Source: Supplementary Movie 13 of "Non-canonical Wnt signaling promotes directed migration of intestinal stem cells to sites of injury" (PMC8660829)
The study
The authors film intestinal stem cells (ISCs) in live, whole-mount adult Drosophila intestines kept ex vivo, and test how signalling genes affect their behaviour after gut damage by infection or laser.

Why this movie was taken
It is one of a set of gene knockdowns in ISCs. RNAi against Otk, a cell-surface protein (fly orthologue of PTK7), was expressed in ISCs together with a cytoplasmic fluorescent protein (GFP/eYFP), shown here in grey. The female fly was fed the gut-damaging bacterium Ecc15 for 16 h, then the intestine was dissected and the posterior midgut imaged by spinning disk confocal. Single panel; one frame every 10 min, 16 frames; printed clock (h:min:s) from 00:00:00 to 02:30:00. Coloured dots and lines are manual tracks added by the authors, one per tracked cell; in the matching movies they follow the protrusion edge or, without a protrusion, the most distal cell cortex. The full description of this movie is cut off; matching movies are 81 µm x 81 µm, so the scale here is likely but not confirmed. No scale bar.

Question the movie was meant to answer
How do the shape and position of Otk-depleted ISCs behave over time in an infected intestine?

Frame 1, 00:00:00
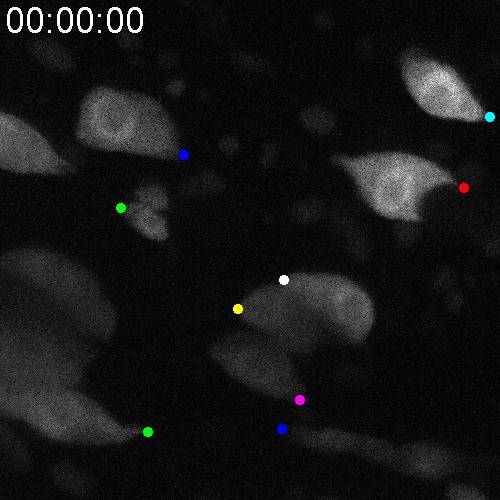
Intestinal stem cells (ISCs) sit at the base of the fly midgut epithelium, against the basement membrane and visceral muscle, wedged between large absorptive enterocytes. They divide to replace lost cells, and Ecc15 feeding, which damages enterocytes, is known to push them into rapid regeneration. This experiment asks whether ISCs in a damaged gut also reshape and move, and whether that needs Otk, a PTK7-family surface protein linked in other systems to Wnt/planar polarity signalling and cell motility. Only the Otk-RNAi cells carry the cytoplasmic reporter, so their outlines show cell shape, while the dark spaces between them should be mostly unlabelled epithelium.

After 16 h of infection, these ISCs are not uniformly rounded. Several taper to a point at one or both ends, and one has pointed corners on either side of a concave edge, probably moulded around an unlabelled neighbour. A fainter cell extends a long, thin process, so Otk depletion has not abolished elongated shapes, although knockdown strength is unknown. Other cells are broad and blunt. Two small, touching bodies could be recent daughters or pieces of one lobed cell. Fainter, blurred cells probably lie outside the focal plane. One frame cannot show whether the tips are extending, retracting or static.

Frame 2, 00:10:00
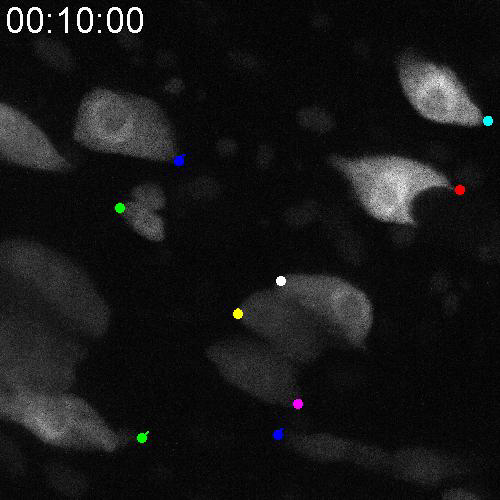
Over these ten minutes the Otk-depleted ISCs mostly hold their shape and position, with no clear protrusion growth and no division. Most tracked tips and the faint background cells shift the same way, by about 1 µm or less if the likely scale holds, which suggests the tissue is settling or the gut wall relaxing rather than ISCs crawling. The lower-left ISC follows this shift, but the untracked ISC at the upper-left edge rises by almost 1 µm while the broad ISC beside it dips slightly, so the tissue probably also deforms or tilts, or that cell moves on its own.

The concave-edged ISC also changes: its hollow looks slightly deeper and its lower corner sharper, while the two upper points persist. An unlabelled neighbour may be pressing in, or the cell's edge may be adjusting around it, though a small focus change could contribute. The brighter cytoplasm and sharper perinuclear rings in several cells favour such a change, and it may also explain why the thin tip of the lower-left cell has faded; retraction cannot yet be concluded. The two small bodies remain touching, without visible separation.

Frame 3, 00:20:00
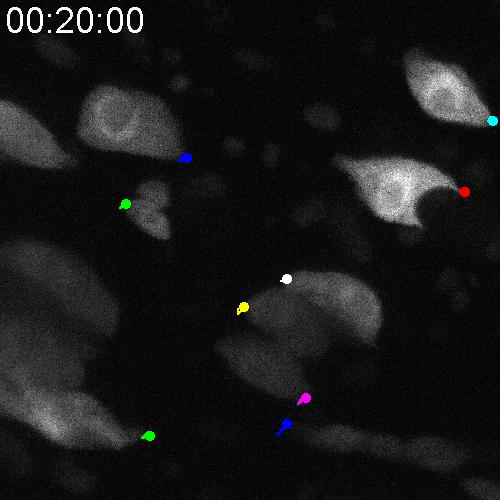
The Otk-depleted ISCs are again mostly carried with the tissue rather than crawling: tips, cell bodies and faint background cells shift together, by nearly 1 µm in the upper part of the field and up to about 2.5 µm in the lowest cells, if the likely scale is right. This shift reverses the previous one and overshoots it, so back-and-forth gut motion, perhaps from visceral muscle, now fits better than the steady settling or relaxation I proposed earlier. Because cells lower in the field move further, the wall is also deforming.

The ISC with the concave edge keeps its three points and its hollow, which looks only marginally rounder. Its nucleus now stands out as a darker disc, while the ring in the crescent-shaped cell below fades, pointing to a slight tilt or focus change rather than reshaping. The lower-left cell's thin tip is visible again, arguing against retraction. The two small bodies still touch, with a shallower notch between them, so they may be one lobed cell or overlapping cells. No division or clear protrusive growth appears.

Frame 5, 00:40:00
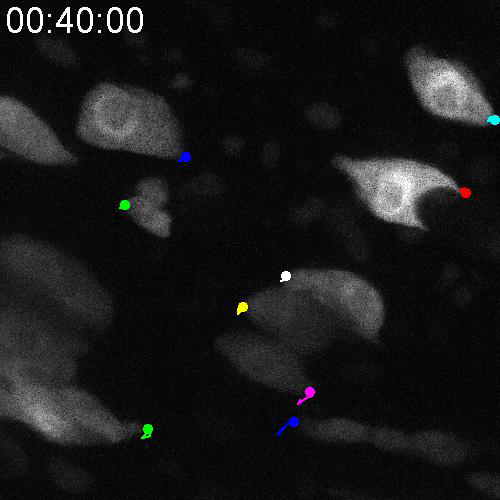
The epithelium under the Otk-depleted ISCs keeps deforming slowly, and this still accounts for most of their movement. ISCs in the upper part of the field move by half a micron or less. Those lower down ride upward by about 0.6 to 1.2 µm, if the likely scale holds, and the body of the lower-left ISC with the thin tip also slides outward by nearly 1 µm, while the long faint cell drifts slightly the other way. Because these lower cells keep drifting upward instead of returning, slow regional relaxation or stretch of the gut wall now fits them better than the back-and-forth motion I proposed.

One small change may belong to a cell. The concave-edged ISC's lower corner sharpens and reaches outward by under 1 µm while its nucleus stays put, suggesting a small local adjustment around its presumed neighbour, or a focus change. The long cell's tracked end shifts about 1 µm toward the cell, but its visible length does not shorten, so this does not show retraction. No ISC divides, and the two small bodies remain joined, with a still shallower notch.

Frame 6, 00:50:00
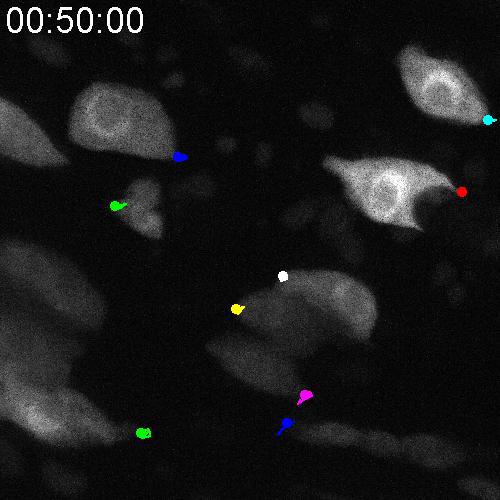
The gut wall again carries the Otk-depleted ISCs. Nearly all of them, and the faint background cells, slide the same way by about 1 µm if the likely scale holds. The previously still upper ISCs join in, and the lower cells give back part of their upward drift. That reversal weakens the one-way relaxation I favoured last time; intermittent muscle motion or sample shift is again plausible.

On top of this, the concave-edged ISC lengthens by perhaps 1 µm. Its tip opposite the hollow moves further than its nucleus and becomes a distinct blunt knob, while the two points beside the hollow lag slightly. This could be a small protrusion, or stretching between moving tissue and an anchored edge. However, new faint signal in the hollow and sharper dim cells nearby suggest a focus change, which might simply reveal more of an existing tip. No ISC divides, and the two small bodies stay joined.

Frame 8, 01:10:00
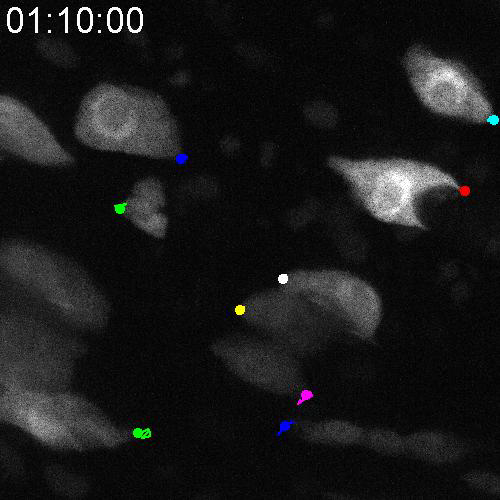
The gut wall swings partway back. Most Otk-depleted ISCs in the centre, upper and right parts of the field, along with the faint background cells, return by about 0.7 to 0.8 µm (if the likely scale holds), almost all of it in the first ten minutes, before the field becomes nearly still. The return recovers only about two thirds of the last slide, and the lower-left cells barely take part, so the wall moves reversibly but unevenly; this supports reversible tissue or sample motion over one-way relaxation.

In the concave-edged ISC, the blunt knob loses its narrow neck and tapers again, but the cell keeps most of the roughly 1 µm it gained. Passive stretching should have relaxed as the tissue returned, so a small slow extension or a focus change that reveals more of the tip are both still open. Its points and hollow persist, so the neighbour it probably moulds around stays put.

The lower-left ISC's tracked tip moves back toward the cell by about half a micron over the two steps, while its body advances slightly. The thin process thus shortens into a stubbier cone, a possible retraction. Because this tip faded and reappeared earlier, loss of dim signal remains possible. No ISC divides, and the two small bodies stay joined despite a clearer cleft.

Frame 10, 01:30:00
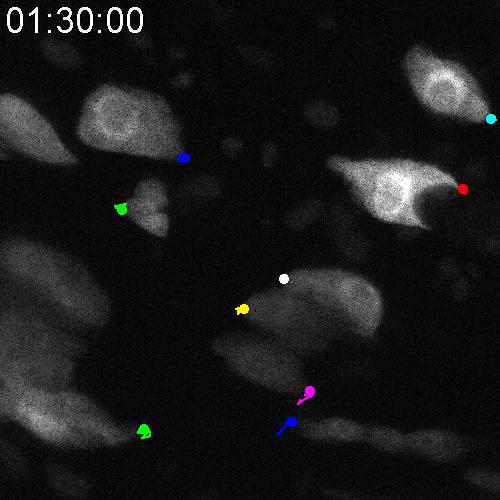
The Otk-depleted ISCs stay in place, while the sheet around them deforms only slightly. Cells on the left and lower side shift inward by about 0.2 to 0.6 µm, if the likely scale holds, while the outer tips of the two right-hand ISCs draw in the opposite way by about 0.4 µm and their nuclei stay nearly still. Such weakly converging motion suggests local compression or tilt of the gut wall, rather than the whole-field sliding seen earlier. The untracked ISC at the upper-left edge advances slightly further than the broad ISC beside it.

The lower-left ISC's tip returns outward by about 1 µm while its body moves less, and the thin process reappears. The retraction I suggested last time was therefore transient at most, and probably just dim signal going in and out of view. In the long faint cell, the tracked end moves over 1 µm toward the cell, but its near and far lobes hardly shift and its visible length stays near 27 µm. The dim end is probably just being placed differently; retraction is not shown. The concave-edged ISC keeps its points and hollow, the small bodies stay joined, and no ISC divides.

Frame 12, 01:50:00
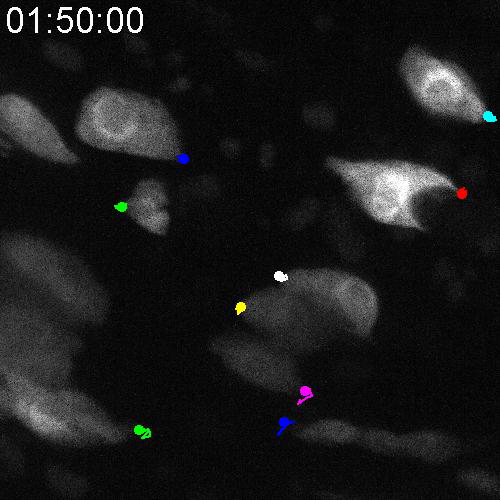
The gut wall again carries the Otk-depleted ISCs, but not all at once. The two right-hand ISCs slide sideways by about 0.3 to 0.4 µm mainly in the first ten minutes, the crescent-shaped ISC moves evenly across both steps to about 0.7 µm, and the lowest cells move mostly in the second, by about 0.5 to 1 µm, if the likely scale holds. Such staggered motion suggests deformation spreading unevenly through the sheet. The broad upper-left ISC and the small bodies barely move, while the untracked ISC at the upper-left edge creeps a little further inward. The long faint cell's tip and both lobes shift the same way, so the cell is translated without clear change in length. The lower-left ISC's dim tip fades again, as it has before.

The concave-edged ISC changes internally. Its nucleus seems to move about 1 µm away from the upper edge, leaving bright cytoplasm between nucleus and hollow, and the upper point beside the hollow dips slightly. The nucleus may be repositioning, but a tilt could also give this view: the crescent-shaped ISC's nucleus becomes clearer over the same interval. The cell's overall outline persists. The two small bodies stay joined, and no ISC divides.

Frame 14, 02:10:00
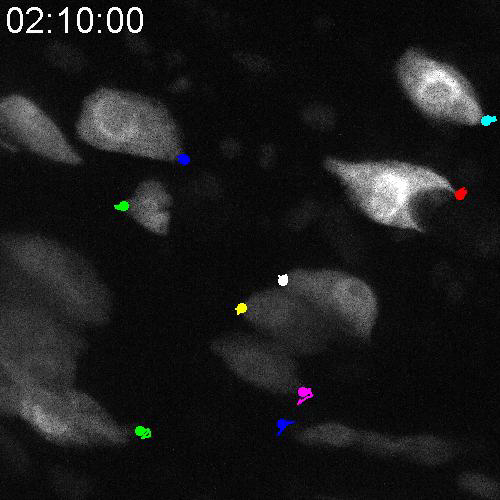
The Otk-depleted ISCs mostly hold shape and position while the sheet converges slightly. The two right-hand ISCs shift inward by about 0.3 to 0.5 µm and most of those on the left shift weakly toward them, the lower-left one by almost 1 µm, if the likely scale holds. This resembles the mild compression or tilt seen around 01:30, so reversible gut-wall deformation still fits better than crawling for most cells. The exception is the untracked ISC at the upper-left edge: its tip has kept advancing and its body looks slimmer, with its rounded rear in view, while the broad ISC beside it hardly moves. Slow independent movement or a tilt could explain this. The long faint cell's tip and body dip together.

The concave-edged ISC keeps all three points, and its hollow changes little. Its nucleus shifts partway back toward the upper edge and becomes less distinct, which weakens the repositioning I suggested and favours a tilt. Other nuclei support this: the crescent-shaped ISC's stands out more while the broad upper-left cell's fades. The crescent's tracked edge draws in by about 1 µm over the two steps while its body hardly moves, too little to call retraction. The small bodies stay joined, and no ISC divides.

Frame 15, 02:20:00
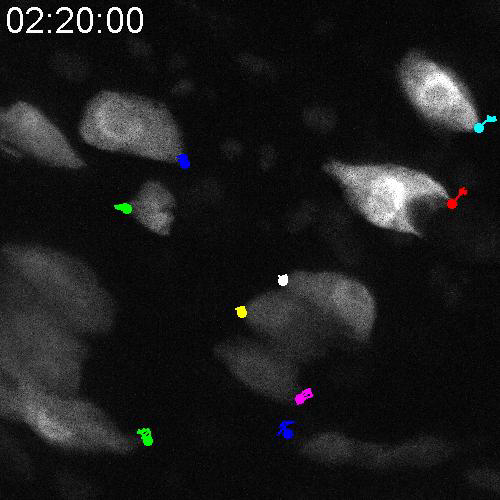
The gut wall converges again, more strongly than before, and it bends the Otk-depleted ISCs rather than only carrying them. The two right-hand ISCs make their largest single-step shifts so far. Their outer tips swing inward and downward by about 2 µm (if the likely scale holds), while their nuclei move less than 1 µm and the concave-edged ISC's opposite end barely moves. That ISC therefore shortens slightly, and the mouth of its hollow narrows by about 1 µm as the upper point closes toward the lower one.

Retraction of both tips is possible, but two separate cells moving the same way in the same interval fits local tissue compression or tilt better. The left-side ISCs support this, shifting toward the centre and downward. The near end of the long faint cell dips by nearly 2 µm while its far lobe draws inward without dipping, so the cell rotates, bows in the middle and blurs. Most ISCs also brighten at this step, as expected if the tissue tilts through the focal plane. The small bodies stay joined with little change in their cleft, and no ISC divides.

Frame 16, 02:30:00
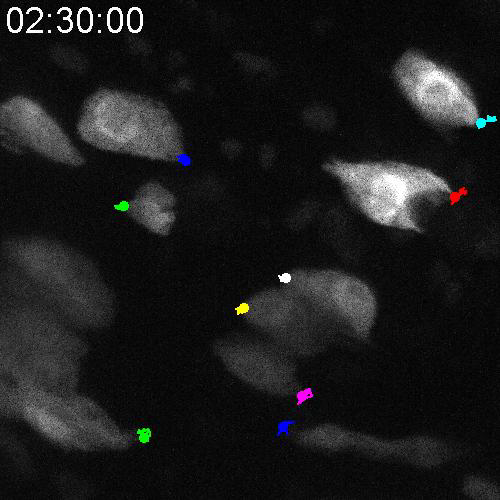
The gut wall partly springs back, so the last inward bend of the Otk-depleted ISCs was at least partly reversible deformation. The two right-hand ISCs' tips swing outward and upward by about 1 µm (if the likely scale holds), roughly half of what they had lost. Most other ISCs shift upward by 1 µm or less, though the broad upper-left ISC and the small bodies hardly move. This weakens the retraction alternative for those tips. In the concave-edged ISC, both points beside the hollow rise while the opposite tip moves little, so the hollow barely reopens. The long faint cell's near end lifts while its far lobe dips slightly, undoing its earlier rotation.

The small bodies remain joined, now with a rounder notch. Over 2.5 h, I saw no division, no large protrusion and no crawling by the tracked ISCs: they kept their basic shapes and places while the tissue moved them. One untracked ISC at the upper-left edge is a possible exception, having advanced roughly 2 µm and slimmed while its neighbour stayed nearly in place. The overall stillness fits impaired motility after Otk loss, but this movie alone, without a control, cannot establish it.

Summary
Intestinal stem cells (ISCs) lie at the base of the midgut epithelium, among the enterocytes they replace and next to the muscle-lined basement membrane. Ecc15 damage is known to drive their division (PMC3022776), and this experiment asks whether they also change shape and move. From 00:00, these Otk-depleted ISCs included tapered, blunt, concave and long, thin cells, and all those forms remained at 02:30.

Most displacement was shared between neighbours and often reversed: sliding by 00:50, partial return by 01:00, and local convergence from 02:10 to 02:20 that partly relaxed by 02:30. Gut-wall deformation, perhaps from visceral muscle, or sample motion best explains this. Tracked tips ended within about 2 µm of their starts, if the likely scale holds. The concave ISC lengthened by about 1 µm around 00:50 and kept most of that, either a small slow extension or more of its tip coming into focus. Apparent tip retractions, as in the lower-left ISC at 01:10, were small, dim and reversed. I saw no division or large protrusion.

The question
The movie answers the descriptive question fairly clearly for tracked cells: Otk-depleted ISCs kept their basic shapes and stayed nearly in place for 2.5 h. Comparing 00:00, 01:10 and 02:30 shows this best, and the compact track tails at 02:30 confirm how little the tips travelled. The cells were not all rounded, so existing points and processes persisted without obvious growth cycles.

It answers only partly what Otk does. In companion movies of infected guts from the same study, ISC nuclei without this knockdown travelled about 6 to 13 µm in 2 h 40 min, and tips of Klar-depleted ISCs reached up to about 16 µm from their starts, whereas Dsh-depleted tips, like these, stayed within about 4 µm. That comparison supports a requirement for Otk, but each is a single gut, the control tracks follow nuclei rather than tips and may include tissue drift, and no knockdown measurement is shown. Dim tips, focus changes and the ten-minute interval could also hide small or brief protrusions.

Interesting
The concave ISC kept its hollow throughout. It probably wraps around an unlabelled neighbour, perhaps an enteroblast or enteroendocrine cell, suggesting a stable contact. I am confident the hollow persists, but not what fills it. Membrane labelling with Su(H) reporter and Prospero staining would identify the occupant.

The untracked ISC at the upper-left edge shows the clearest motion of its own. Its tip moved inward by roughly 1.5 µm between 01:10 and 02:10, and by 2 to 3 µm over the whole movie, bringing its rounded rear into view as its body slimmed by about 15%, while the broad ISC beside it ended within about half a micron of its start. This could be slow, independent movement and would qualify the "stationary" reading; tilt is also possible, so confidence is low to moderate. Z-stacks with a basement-membrane or muscle reference would separate them.

The two small bodies grew harder to distinguish: the notch between them halved from about 1.6 to 0.8 µm by 00:40 and stayed shallow to 02:30. They could be a daughter pair pressing together, one lobed cell or overlapping cells. Confidence is low to moderate; membrane and nuclear markers in 3D would show which, and Delta and Su(H) reporters their fates.

